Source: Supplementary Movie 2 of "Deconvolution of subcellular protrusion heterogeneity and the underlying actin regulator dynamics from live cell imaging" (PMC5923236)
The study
The authors film the leading edge of migrating PtK1 epithelial cells, measure edge velocity in small windows along it, group the velocity time courses by unsupervised machine learning, and test how actin regulators relate to each group.

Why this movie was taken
It is the control for an Arp2/3 inhibition experiment. The cell was incubated for an hour before imaging with 50 µM CK689, the inactive counterpart of the Arp2/3 inhibitor CK666. Grey is CellMask Deep Red, a membrane stain, which shows the cell against the dark background. Coloured outlines are software overlays, not fluorescence: they mark edge windows (initially about 500 nm) by assigned protrusion cluster: blue I, cyan II-1, yellow II-2, red II-3, magenta III. Protrusion events too short or too small were not clustered. Single panel, spinning disk confocal, one frame every 5 s, 0 to 995 s on the printed clock. Scale bar 20 µm.

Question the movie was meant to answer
How does the edge of a control-treated cell move over time, and which protrusion clusters are assigned where and when along it?

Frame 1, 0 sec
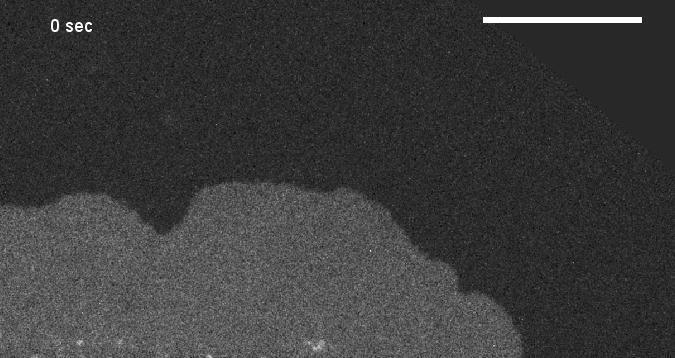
The PtK1 epithelial cell is spread on its substrate with a broad, thin lamellipodium facing open space. In such sheets, known work shows that Arp2/3 nucleates branched actin just behind the membrane, filament elongation pushes the edge outward, and adhesions, myosin contraction and membrane tension set how far it goes before it stalls or retracts. Neighbouring micrometre-scale stretches of edge can therefore run different cycles at the same time, which is what the clusters sort. CK689 should leave Arp2/3 active, so this cell gives the baseline for judging CK666. CellMask reports only where the membrane, and hence the cell, lies; actin activity has to be inferred from edge motion.

At the start the edge is already uneven: broad, rounded lobes are separated by a cleft about 6 µm deep, with smaller steps down the cell's flank. This suggests that segments have advanced and withdrawn out of step before filming, the cleft probably being a stretch that retracted or lagged, though one frame cannot give direction. Evenly dim staining behind the edge fits a flat sheet, and the few bright spots deeper in are probably internalised, dye-carrying vesicles. No window carries a cluster outline yet, so no classified protrusion is marked at this moment.

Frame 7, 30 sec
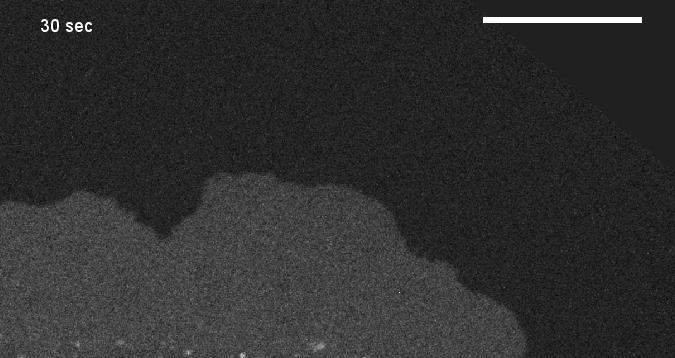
The central lobe is protruding while the edge beside it withdraws, so neighbouring stretches are in opposite phases. The lobe's front next to the cleft advances fairly steadily, by about 1 µm in 30 s (roughly 2 µm/min), probably because branched actin is growing against the membrane there faster than it flows rearward. Over the same period both walls of the cleft pull back and its base sinks by somewhat under 1 µm. This supports the earlier guess that the cleft is a retracting stretch, where weak adhesion, contraction or slower assembly lets the network slip inward; membrane staining cannot separate these.

Farther down the flank, the edge just below the central lobe draws in slightly, while the notch above the lowest lobe partly fills and that lobe's outer margin creeps outward. The switch from advance to retraction thus occurs over only a few micrometres, implying local rather than cell-wide control. No window carries a cluster outline yet, so this visible protrusion is still unassigned.

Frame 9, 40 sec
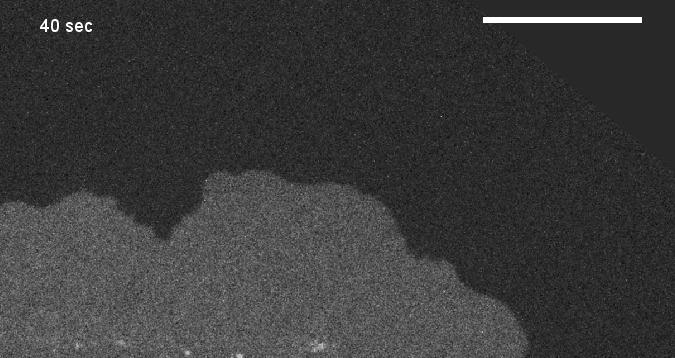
The central lobe is still protruding, but unevenly. Over 10 s a short stretch of its front bulges out by roughly 0.3 µm, keeping close to the earlier pace of about 2 µm/min, while a shallow dip remains between it and the shoulder beside the cleft. Network growth is probably outpacing rearward flow more strongly in some patches than in others a micrometre or two away.

The cleft has nearly stopped deepening. Its base barely moves, though its tip looks narrower and steeper-sided, so inward pull there may now be roughly balanced by assembly or held by adhesions. Ten seconds is too short to call this a switch to protrusion. The lowest lobe's margin creeps outward only marginally, and the flank is otherwise nearly still.

CellMask looks brighter, but the background rises too, so this does not indicate membrane gain. Still no window carries a cluster outline.

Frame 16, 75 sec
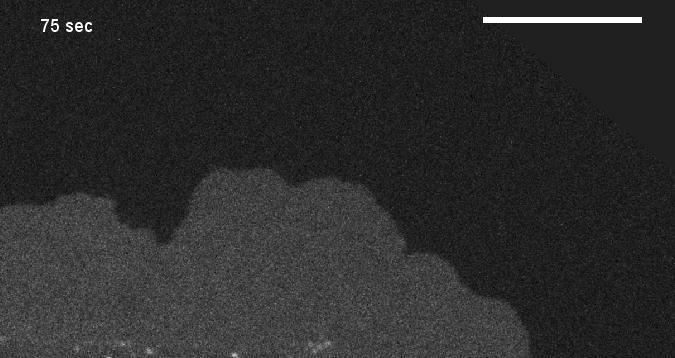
The central lobe is now widening as well as advancing: its corner pushes sideways into the cleft by about 1.5 µm, turning the upper part of a wall that had been retracting into a protruding one. Actin assembly has probably spread along the edge around the corner, although an easing of contraction could also release it. The opposite wall still draws back by about 1 µm, and the cleft's base sinks slightly, so the retraction persists there and protrusion stays confined to one side.

Along its front, the lobe gains about 0.5–0.8 µm, slower than before. The patches on either side of the dip advance while the dip holds or slips back slightly, so the front is splitting into two bulges, consistent with separately regulated micrometre-scale segments. The small flank bulge below the lobe also creeps out by under 1 µm, while the lowest lobe barely moves. These protrusions still carry no cluster outlines.

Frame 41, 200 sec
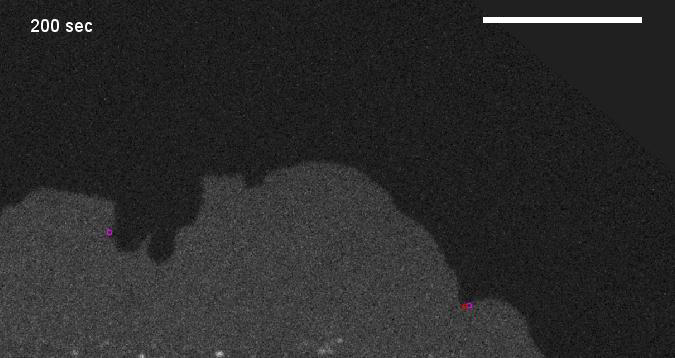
Protrusion has shifted across the central lobe. Its cleft-side front stalls, then withdraws by about 1 µm, and its sideways push into the cleft reverses late in the interval, while the other half rises about 2 µm and the flank below sweeps out by up to about 4 µm (roughly 2 µm/min). The step on that flank starts filling at about 95 s, merging two segments into one smooth arc, so assembly probably outpaces rearward flow along a long, continuous stretch. The earlier dip did not split the front lastingly: it fills, and a new notch opens nearer the cleft, between retracting and advancing edge. Across the cleft, the far lobe's crest also advances by 1.5–2 µm.

The cleft widens and its base sinks 2.5–3 µm, leaving a thin spike that probably marks a local adhesion or actin bundle resisting withdrawal.

The first clusters appear: III on the cleft's far wall by 180 s, then II-3 beside III in the deepened notch above the lowest lobe. These probably mark protrusions just starting after retraction. The larger flank advance is unassigned although its onset is visible; in the same group's later PtK1 work only protrusion events longer than 250 s were clustered (PMC11538677), so this one may prove too short.

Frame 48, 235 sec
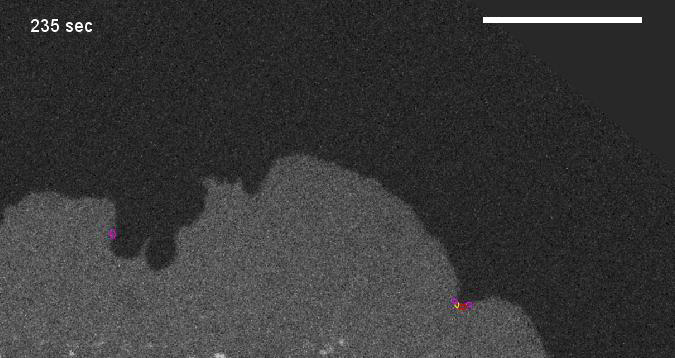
The central lobe's protrusion is shifting back toward the cleft. The shoulder beside the notch advances steadily by about 1.4 µm (roughly 2.5 µm/min), while the former crest flattens and slips back about 0.5 µm. The upper flank still gains 1–1.5 µm, but the lower flank has nearly stalled; the lowest lobe's outer margin creeps out by 0.6–0.8 µm. Actin assembly probably outruns rearward flow at the shoulder but no longer does so at the crest, though changes in adhesion or contraction could also contribute.

Across the notch, the lobe's cleft-side front keeps retracting and turns ragged, with tiny spikes that may be actin bundles or adhesions resisting withdrawal. The notch deepens about 1 µm between these opposed motions. The lobe beyond the cleft also withdraws by about 0.5 µm, while the cleft base rounds and sinks nearly 1 µm. The spike's tip slips back slightly less than the hollows beside it, so the spike does not shorten and its anchor probably still holds.

Above the lowest lobe, II-3 spreads to neighbouring windows, then II-2 and a further III appear on the flank side. Onset seems to propagate sideways, with little visible advance yet; the labels reflect whole velocity courses, not present speed.

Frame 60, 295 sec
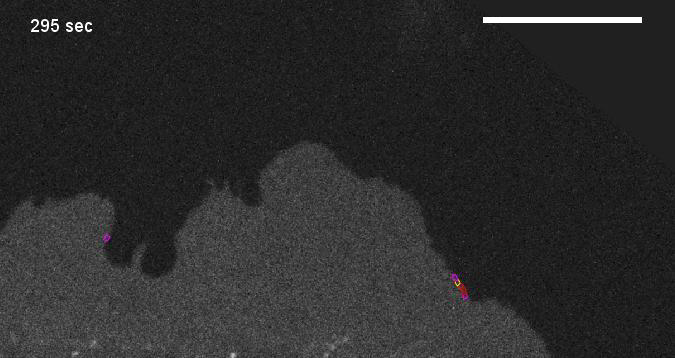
The central lobe's broad protrusion is narrowing to a rounded bulge. The shoulder beside the notch becomes the new crest and advances about 1.5 µm (1.5 µm/min), slower than before, while the edge just past it holds or slips back by up to 1 µm, so a dip opens between bulge and flank. Beyond the dip, the upper flank first gains about 1 µm, mostly by 275 s, and then stalls; only the lower flank turns to withdrawal, losing about 1 µm. Protrusion is thus breaking into separate stretches rather than ending across the whole flank, probably because assembly keeps ahead of rearward flow in some and not in others, although adhesion loss or contraction could contribute.

Above the lowest lobe, the edge carrying II-3 fills outward by about 1–1.5 µm, so these windows, with II-2 and III beside them, are now visibly protruding between the retracting lower flank and the lowest lobe's margin, which draws in by about 0.7 µm. The III window on the cleft's far wall instead moves inward by nearly 1 µm, so my earlier reading of it as starting to protrude is not borne out.

The cleft-side front keeps withdrawing, leaving spikes, and the cleft base sinks about 1 µm. The spike inside persists and becomes longer as the hollows deepen around it, which fits a lasting anchor.

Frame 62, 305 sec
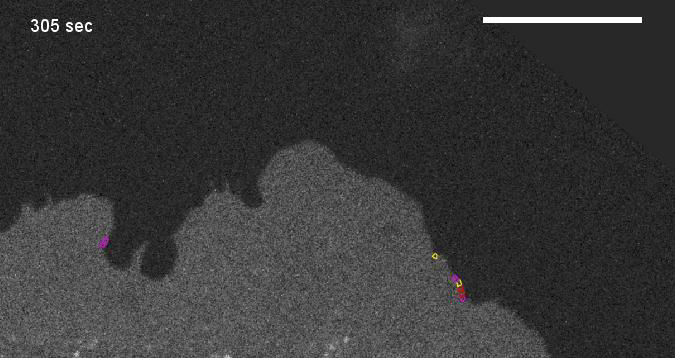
The shoulder that became the central lobe's crest is close to stalling: it gains only about 0.2 µm in 10 s, near the limit of what can be measured. Actin assembly there may now be roughly balanced by rearward flow and membrane tension, though this is too short to call a reversal.

Retraction continues elsewhere, fastest at the far side of the cleft. The outer front of the lobe beyond the cleft loses about 0.5–1 µm, while the ragged cleft-side front draws in by only 0.2–0.3 µm; both keep fine spikes. These are probably actin bundles or adhesions that lag as the sheet between them slips back.

On the withdrawing flank, a new II-2 window appears about 4 µm above the existing group, with no clear advance yet. This suggests a separate onset rather than simple sideways spread. The II-3 windows pause or slip back slightly, so their earlier gain is not sustained here. On the cleft's far wall, III extends to neighbouring windows while that edge still slips inward by 0.2–0.3 µm, so the label does not yet coincide with visible protrusion.

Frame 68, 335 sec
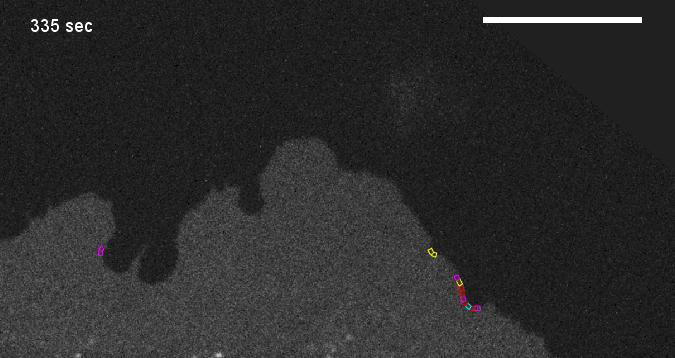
The central lobe's crest has essentially stopped advancing, gaining only 0.3–0.5 µm in 30 s, so actin assembly there is now probably almost balanced by rearward flow and membrane tension. The near-stall seen earlier has lasted. The crest is flattening while the dip beside it deepens by about 0.7 µm. Just past the dip the flank holds or gains up to 0.5 µm, and only its middle withdraws, by about 1 µm, so retraction is local rather than spread over the whole flank.

The notch on the crest's other side sinks by about 1 µm. The outer front of the lobe beyond the cleft pulls back by up to about 2 µm, and its spikes shorten into the edge, as expected if lagging bundles or adhesions eventually yield. The spike inside the cleft still holds, however, while the adjoining base sinks about 0.5 µm.

Classified onsets extend around the notch above the lowest lobe, where the first II-1 appears by 315 s, followed within 5 s by II-3 and III on that lobe's margin. The margin still slips back by 0.5–0.9 µm, and the II-2 flank windows barely move. The III windows on the cleft's far wall again move inward, so none of these labels yet matches clear protrusion.

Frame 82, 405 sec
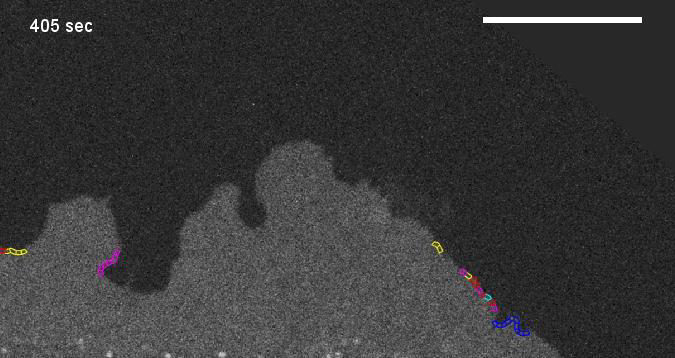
Some classified windows now visibly protrude. Above the lowest lobe, the II-3 group and its neighbours fill the notch outward by about 2–2.5 µm, fastest until about 370 s (roughly 3 µm/min), probably because actin assembly again exceeds rearward flow. On the cleft's far wall, III windows barely move at first, then push into the cleft by about 2 µm after 380 s. This late burst fits the accelerating behaviour the study ascribes to III, so the label preceded clear advance.

The upper flank keeps retracting by about 1.5–2 µm and turns ragged, while an unassigned bulge swells just below it and the adjoining II-2 windows gain about 1 µm. On the lowest lobe, the first cluster I windows appear by 370 s; that margin becomes jagged, denting inward around a small point.

The spike inside the cleft disappears by 370 s, so its anchoring bundle or adhesion probably yielded, and the base sinks 1–2 µm. The central crest remains stalled. Beyond the cleft, the lobe's outer flank withdraws 2–3 µm, with II-2 and II-3 windows newly marked at its foot.

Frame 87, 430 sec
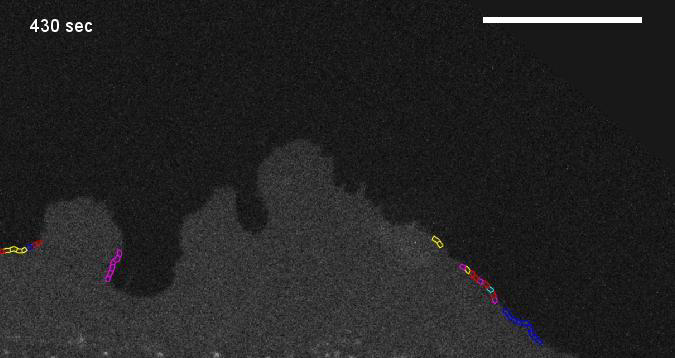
The lowest lobe has switched from denting inward to filling out. Its cluster I windows smooth the jagged margin as the hollows on either side of the small point advance by about 1.5–2 µm, mostly after 415 s, while the point itself hardly moves. Actin assembly probably now outpaces rearward flow in the hollows. The point may mark an adhesion or bundle that held while its neighbours slipped back. The study describes cluster I as fluctuating, so this burst alone does not predict a sustained advance.

On the cleft's far wall, III windows keep pushing into the cleft by 0.5–1 µm, straightening the wall, while the cleft base sinks about 0.5 µm. The II-2 and II-3 flank windows gain about 0.5–1 µm, most at their lower end.

Unclassified stretches still retract: the notch beside the stalled crest deepens by about 0.5 µm, and the upper flank withdraws 1–1.5 µm between lingering spikes. The bulge below it has stopped swelling. At the far lobe's outer foot, I and II-3 join II-2 as onsets extend toward the withdrawing flank.

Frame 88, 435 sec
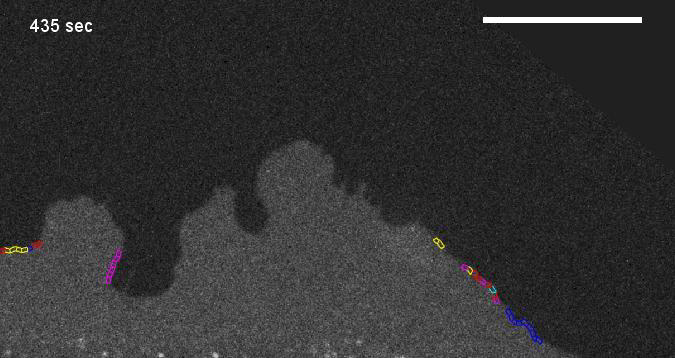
The edge largely keeps its existing pattern over these 5 s, and most stretches move no more than can be measured reliably. The clearest motion is on the lowest lobe, where the upper cluster I windows advance by roughly 0.3–0.5 µm while the small point beside them hardly moves. This continues the filling of the hollows, probably because actin assembly still exceeds rearward flow there. The II-2 and II-3 groups on the flank above creep out by about 0.2–0.3 µm, so both parts of the lower edge may be protruding together, but only slightly.

The III windows on the cleft's far wall barely move, which is too brief a pause to say their burst has ended. The central crest stays stalled, the notch beside it deepens marginally at most, and the lingering spike on the upper flank persists, so its bundle or adhesion has probably not yet yielded. The whole field brightens, background included, so this is not membrane gain.

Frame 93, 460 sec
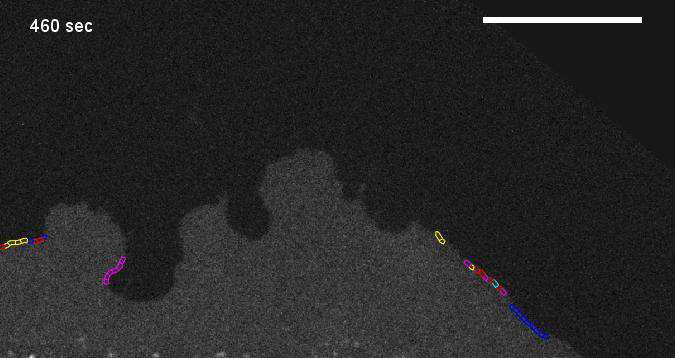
The central lobe's crest has passed from stall into retraction, slipping back about 1 µm, fastest near the end, and losing its round outline. Rearward flow or contraction probably now exceeds assembly there. The notch beside it widens and deepens by just under 1 µm, while the shoulder across it drops about 1.3 µm. On the upper flank, the sheet between spikes sinks about 1 µm; the bulge below holds but is left as a pointed corner, perhaps over an adhesion.

The lower edge does the opposite. The II-3 group and its neighbours advance about 0.5 µm at their upper end and up to 1.4 µm at their lower end, and the cluster I hollow fills by about 1 µm to meet the small point, leaving a smooth front. This suggests neighbouring classes protruding together. At the far lobe's outer foot, classified windows, mostly II-2, also gain almost 1 µm while that lobe's top withdraws similarly.

On the cleft's far wall, only the upper III windows advance, by almost 1 µm; the lowest slip slightly back as the cleft base sinks.

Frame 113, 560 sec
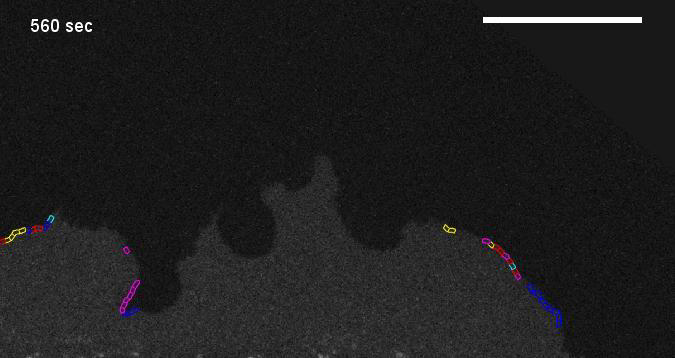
The cell's edge has polarised further: most of the central lobe collapses while the flank below builds one long protruding arc. The crest loses about 4–5 µm except at one finger, whose tip slips back less than 1 µm, probably because an adhesion or actin bundle holds it while rearward flow or contraction draws in the surrounding sheet. The upper-flank spikes give way by about 545 s as that edge withdraws some 5 µm, and the notch deepens about 2 µm.

Below, the II-2, II-3 and I windows gain roughly 2–4 µm despite a brief II-3 dent near 475 s, so assembly there probably outpaces flow. The lowest cluster I windows stall after about 525 s, and the unlabelled margin just beyond them, which had also advanced, pulls in by 1–3 µm after about 510 s, so the arc is rounding off against a retracting end. The neighbouring pointed corner rounds out and joins this front, so my suggestion of an adhesion there is weakened.

On the cleft's far wall, III advances up to 4 µm, fastest late, narrowing the cleft while its base sinks about 1.5 µm; cluster I appears at the base by 530 s. The far lobe's top drops about 2.5 µm as its foot fills outward, with II-1 newly marked beside it.

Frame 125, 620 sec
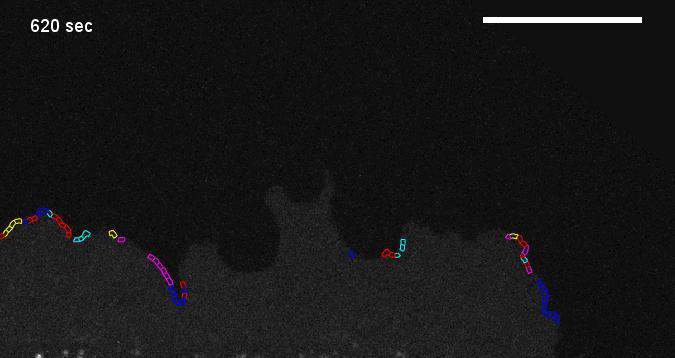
The cleft is closing from one side as its far wall extends a protruding sheet across it. The III windows advance about 4–6 µm, faster at first in the lower ones, leaving a slit just over 1 µm wide, while the opposite wall hardly moves despite new I and II-3 labels. Actin assembly probably exceeds rearward flow strongly along that wall. The long-sinking cleft base now rises about 1 µm, mostly after 610 s, joining the protrusion.

The central lobe keeps collapsing. Its finger thins to a thread and the tip slips back about 2 µm, so whatever anchored it is probably yielding, and the sheet beside the cleft drops about 4 µm. The hollow on the upper flank also sinks about 1 µm, with I, II-3 and II-1 onsets appearing there late.

The long lower-flank arc is breaking up: its upper part withdraws about 1 µm as II-2 disappears, the II-3/III group advances 1.5–2.5 µm, and the lowest cluster I windows slip back slightly. Beyond the cleft, the lobe's foot advances almost 2 µm beside a retracting dip.

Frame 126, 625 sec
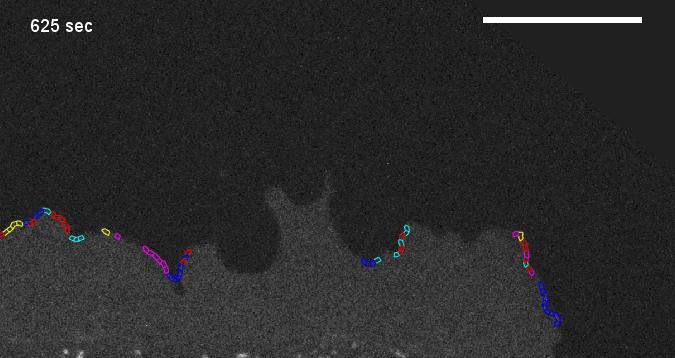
The cleft is zipping shut from its deep end as the extending far wall closes on the opposite wall. The software outline at the base jumps outward by about 3 µm in 5 s, but the cell does less: a narrow dark slit, almost as dark as open space, still runs on from the cleft for about 1.5 µm below the new outline. Its inner end has therefore risen by only about 1 µm, at most some 12 µm/min, with the rest of the jump coming from an outline that no longer enters the thin slit. Even this is faster than steady protrusion elsewhere on this cell, probably because two nearly parallel walls converge, so a short sideways advance moves the meeting point a long way. CellMask cannot show whether the membranes behind it touch, overlap or fuse.

Cluster labels shift along the edge on both sides, by about 2 µm in the upper-flank hollow while the edge itself hardly moves, which probably reflects window renumbering as the contour shortened rather than travelling protrusions. More I and II-1 windows are also marked in that hollow than before, so onsets are probably still spreading there. The central lobe's two fingers hardly move, so whatever anchors the thin finger still holds.

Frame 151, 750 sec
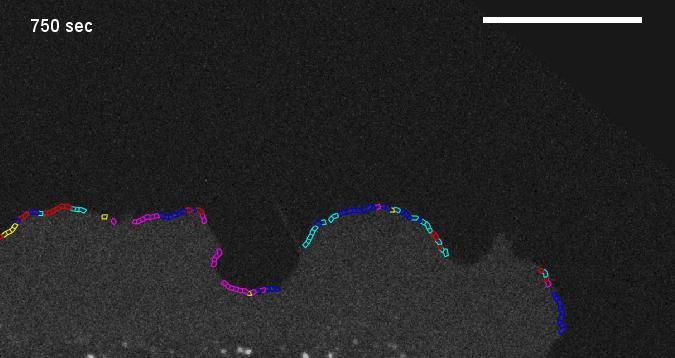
The edge has inverted its pattern: former hollows now lead, while the old central lobe has collapsed. The cleft zips shut, its open end rising about 7 µm by 665 s and fastest, at about 14 µm/min, until 645 s; the merged sheet then creeps about 2–3 µm farther. The thin slit below the outline is gone by 635 s and staining is even, which argues against lasting overlap but cannot prove fusion.

The central lobe's thin finger yields by 665 s. The thick finger's tip holds until about 690 s as its stalk thins, then collapses by 730 s to a faint thread, probably a retraction fibre left on an adhesion. The notch sinks about 2 µm more, with III, II-2 and I labels but no clear advance yet.

The upper-flank hollow becomes a rounded I/II-1 lobe, gaining about 7 µm and accelerating to 4–6 µm/min after 710 s, so assembly there probably increasingly exceeds rearward flow. This is more sustained than "fluctuating" cluster I suggests. The unclassified flank beyond withdraws up to about 4 µm around a spike; the II-3/III and upper cluster I windows below gain about 1.5 µm.

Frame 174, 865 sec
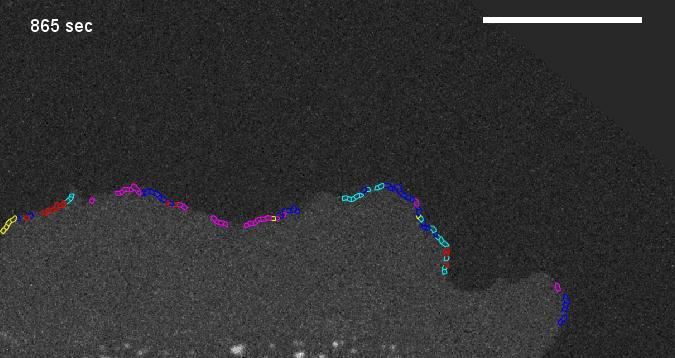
The cell is now rebuilding the deep notch left by the central lobe's collapse, turning two lobes and a gap into one nearly continuous front. The notch base rises about 8–9 µm, accelerating from about 2 µm/min before 790 s to roughly 7 µm/min after 825 s. This matches the accelerating behaviour described for III, which dominates there, although neighbouring II-2 and I windows rise too. Assembly probably increasingly exceeds rearward flow, while both walls move into the narrowing gap and add to the late speed. The thin retraction fibre is no longer visible.

The I/II-1 lobe gains about 1.5 µm by 790 s, then its crest nearly stalls and becomes indented before a small late advance, so cluster I looks more "fluctuating" here than I suggested. Its notch-facing side keeps filling. The merged front beyond the notch also advances up to about 4 µm.

In contrast, the unclassified flank hollow sinks about 3 µm and its spike yields by about 825 s, while cluster I on the lowest lobe advances less than 1 µm.

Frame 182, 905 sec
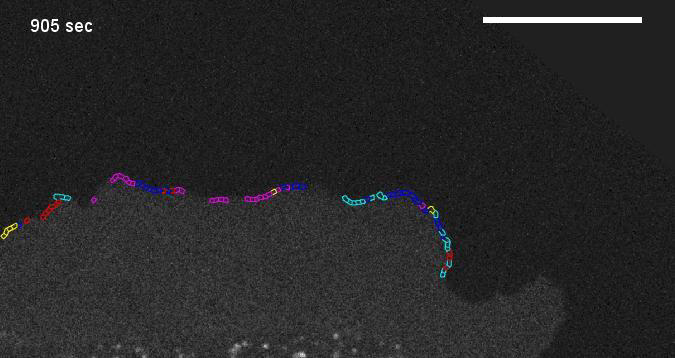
The cell has almost levelled its front: the III-dominated notch base rises another 3 µm at a steady pace of about 4.5 µm/min, slower than the preceding 7 µm/min. Acceleration there has therefore ended, though assembly probably still exceeds rearward flow. The adjoining II-3 and I windows help fill the slope, while the merged front's III crest gains about 1.5 µm, leaving a small dip between it and the neighbouring II-1 point.

The I/II-1 lobe moves from near-stall into partial retraction: its crest slips back about 1.5 µm as its outer shoulder advances by up to 2 µm. Protrusion thus shifts around the lobe, perhaps because assembly weakens at the crest while persisting beside it.

The unclassified flank hollow sinks about 1.5 µm more. On the lowest lobe, cluster I labels thin out and vanish by 900 s, as does III, while the margin stalls and then slips back slightly, consistent with those protrusion events ending.

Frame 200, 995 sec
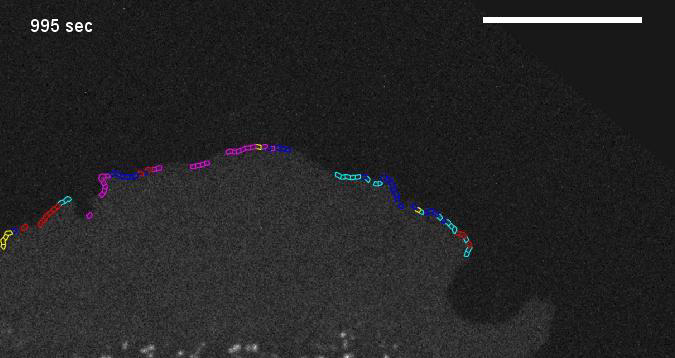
The cell has rebuilt its front into a broad dome, with the former notch base now its crest. This III-dominated stretch rises about 6 µm, holding about 4.5–5 µm/min until 945 s before slowing to about 3.5 µm/min. Assembly probably still exceeds rearward flow, but by a shrinking margin, perhaps as membrane tension rises.

The adjoining slopes fill by 2–4 µm, including the near side of the I/II-1 lobe, which divides further: its former crest sinks about 1.5 µm beside a pointed corner, and its outer shoulder pushes about 2.5 µm sideways. The merged front's III corner extends sideways rather than forward, and the dip beside it sinks about 1.5 µm despite a III label.

The unlabelled flank hollow deepens about 2.5–3 µm, its thin spike disappearing by 950 s, and the lowest lobe withdraws up to 3 µm. With CK689, the edge thus keeps diverse, local protrusion-retraction cycles until filming ends; one cell cannot by itself show the effect of CK666.

